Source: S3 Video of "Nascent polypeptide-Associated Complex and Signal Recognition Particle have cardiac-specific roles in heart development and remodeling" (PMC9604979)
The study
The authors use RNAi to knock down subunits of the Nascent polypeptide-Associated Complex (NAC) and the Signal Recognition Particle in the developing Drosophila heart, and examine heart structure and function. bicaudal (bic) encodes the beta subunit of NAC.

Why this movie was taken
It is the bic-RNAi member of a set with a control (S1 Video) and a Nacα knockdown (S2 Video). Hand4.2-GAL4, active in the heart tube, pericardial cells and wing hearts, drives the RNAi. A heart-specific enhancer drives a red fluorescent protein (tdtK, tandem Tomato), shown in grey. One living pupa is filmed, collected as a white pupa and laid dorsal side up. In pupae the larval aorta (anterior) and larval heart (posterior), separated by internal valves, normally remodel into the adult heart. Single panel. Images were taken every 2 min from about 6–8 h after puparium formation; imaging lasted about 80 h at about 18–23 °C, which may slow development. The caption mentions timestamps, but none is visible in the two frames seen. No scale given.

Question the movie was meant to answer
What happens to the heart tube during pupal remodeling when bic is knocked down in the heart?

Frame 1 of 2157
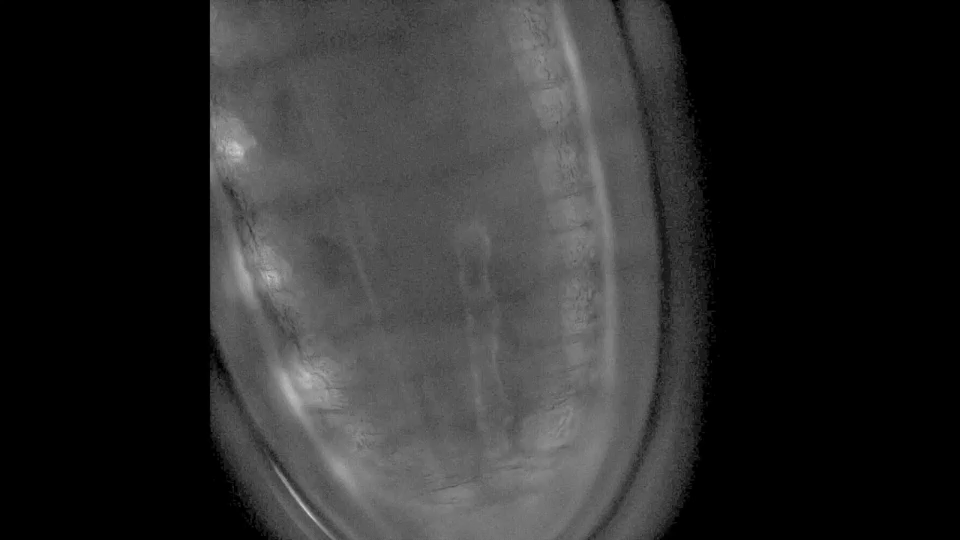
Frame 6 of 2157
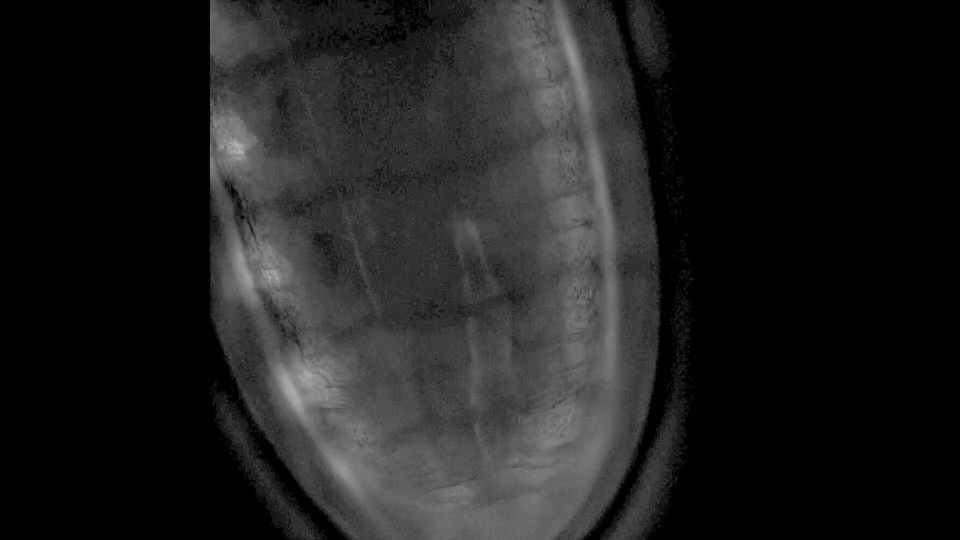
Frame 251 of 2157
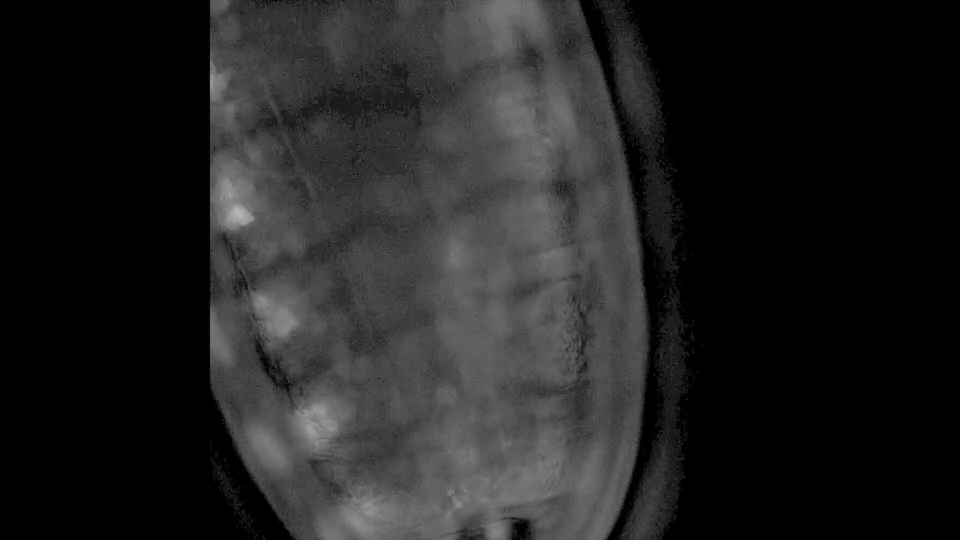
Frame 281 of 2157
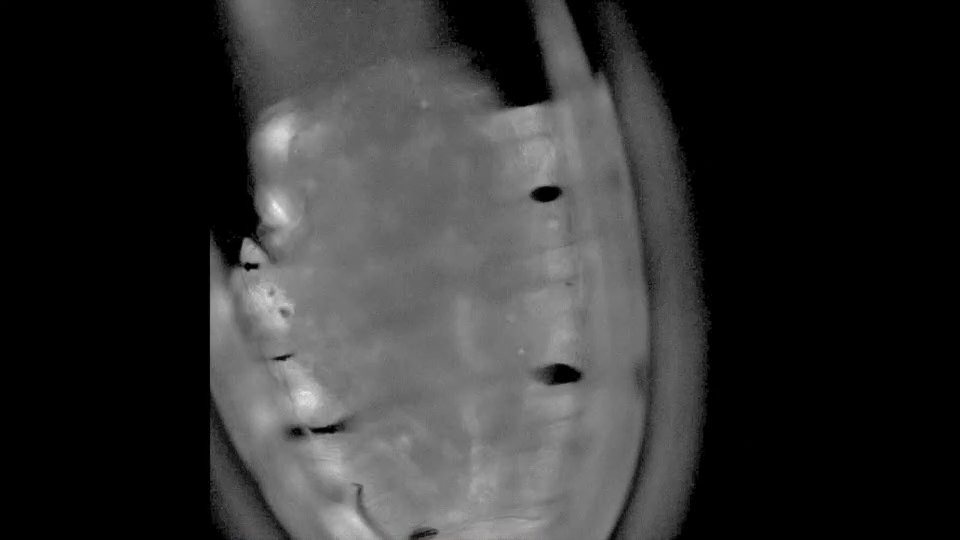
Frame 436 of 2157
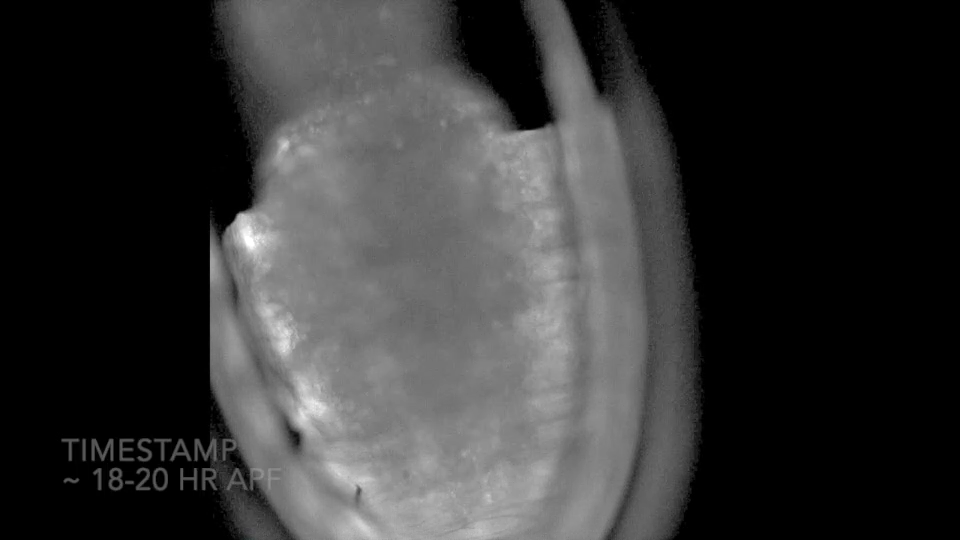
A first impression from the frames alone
The larval heart dims hours before pupation while a nearby thin structure stays visible. Seen: the tube walls are crisp at frame 62, absent at frame 124, faintly back as a streak near frame 185 and not clear at frame 247. A thin oblique line to one side of the tube can still be traced in several of these frames, so gross defocus alone is a weak explanation. According to the earlier notes, the control chamber stays bright until pupation. Inference: cardiomyocytes short of NAC beta may already be losing tdtK or failing in the prepupal period, before adult remodeling starts. Caveat: lumpy haze, probably fat body, rises on the heart side and could hide the tube without dimming the other line.

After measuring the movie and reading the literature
Larval heart outline blurs hours before pupation
In this one bic-knockdown pupa the sharp outline of the larval heart blurs about six hours before the head everts, but a broad bright band stays at its place and pieces of wall sharpen again, so a heart hidden by overlying tissue fits better than early heart death, although the movie cannot prove it.

The tests that would decide this finding cannot be run on the movie: imaging in depth, a cell-death marker and more pupae. What follows concerns one bic-RNAi animal.

Before head eversion, the larval heart of a Drosophila prepupa lies under the dorsal body wall. Here its two walls are sharp for about two hours, then lose definition over frames 69-109, about six hours before head eversion at 253-261. The narrow-ridge score falls from 3.79 to 1.58, close to tissue beside it. The first reader saw a real change.

It is not a clean disappearance. A broad bright band exceeds the left off-tube box in 44 of 44 later sampled frames. Fitting those frames as a blurred early heart gives about 4 px of blur and a median amplitude of 0.98, at least 0.8 in 37 of 44. Pieces of wall stand out again in 10 of 18 frames at 181-249, and streaks lie at the midline after head eversion. Cuticle texture at the side is unchanged, so the whole field did not defocus. Brightness rises first on the heart side, with lumpy tissue. This looks like a heart lying deeper or covered.

Several measurements count against that. Broad signal above the off-tube box falls about 23%, and 8 of 44 frames lie below the early minimum. Haze can add to the band: the same fit gives amplitudes above 1 in the other movies, so reporter conservation is not shown. Most brightening follows the blurring. That the cover is fat is inference, consistent with fat cells dissociating by 10 h APF.

The control keeps crisp walls until head eversion, apart from brief dips; the Nacα-RNAi heart loses them within the first frames, though with only two early frames to compare. One pupa per genotype cannot separate gene from mounting, focus or age.

The paper says tubes were present before 20 h APF and later vanished, with fat filling the midline. Its Fig 1F shows only haze for bic at ~14-20 h, without remark. Tubes persist at 24-28 h in Nacα knockdown, not shown for bic. No paper found describes prepupal fading; only the timing is left as new.

Verdict: loss of sharpness confirmed; early reporter loss or heart failure not supported, and not excluded. Local blurring or covering is likeliest (about 65%).

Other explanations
1) Early reporter loss or cardiomyocyte failure (the reader's inference) as the main cause, about 15%. For: both knockdowns, not the control; 8 of 44 later frames below the early wide-signal minimum; about 23% mean drop. Against: amplitude below 0.6 in 0 of 44; walls and streaks partly return; fixed Nacα hearts still have tubes at 24-28 h APF (S1B, Fig 3E), though no such bic image exists. 2) A smaller reporter drop, or a slack, narrowed or detached tube, plus occlusion, about 15%. For: the 23% drop and thin, patchy returning streaks. Against: one focal plane cannot separate brightness from depth. 3) Whole-field defocus, bleaching or display scaling together, about 5%: lateral cuticle texture is flat; the control keeps its tube; the only display step before head eversion is between frames 1 and 5. Heartbeat phase gives frame-to-frame scatter, not a lasting drop.

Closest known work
Nearest: PMC9604979 (opened), the source: same movie, eventual heart loss and fat filling, haze in Fig 1F; it dates disappearance after 20 h APF. What is left as new is only the timing: crisp walls lost about 6 h before head eversion in this one pupa. PMC8464599 (opened, passages): wild-type fat body is an attached sheet until 8 h APF, with obvious dissociation (about 39%) at 10 h; fits the covering tissue, no heart imaged. PMC4855724 (opened, passages): head eversion about 12 h APF; doomed body-wall muscles change shape before it; not heart. PMC4482443 (opened, passages): Hand-GAL4 Talin depletion harms the heart at several stages; no live prepupal imaging in the passages read. Searches returned no report of prepupal heart fading after NAC knockdown.

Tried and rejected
Oblique line as a focus reference: its negative correlation vanished with an angle-adaptive measure, dropped. Single-frame blur match (61 to 157): replaced by the all-frame fit, which agrees on average but shows 7 of 44 below 0.8 amplitude. That fit as proof of kept reporter: rejected, since amplitudes above 1 in the other movies show added light. Mean midline brightness: confounded by haze. Post-eversion bic ridge scores: too weak, the streaks rest on pictures. A first version of the fit returned no output and is not used.

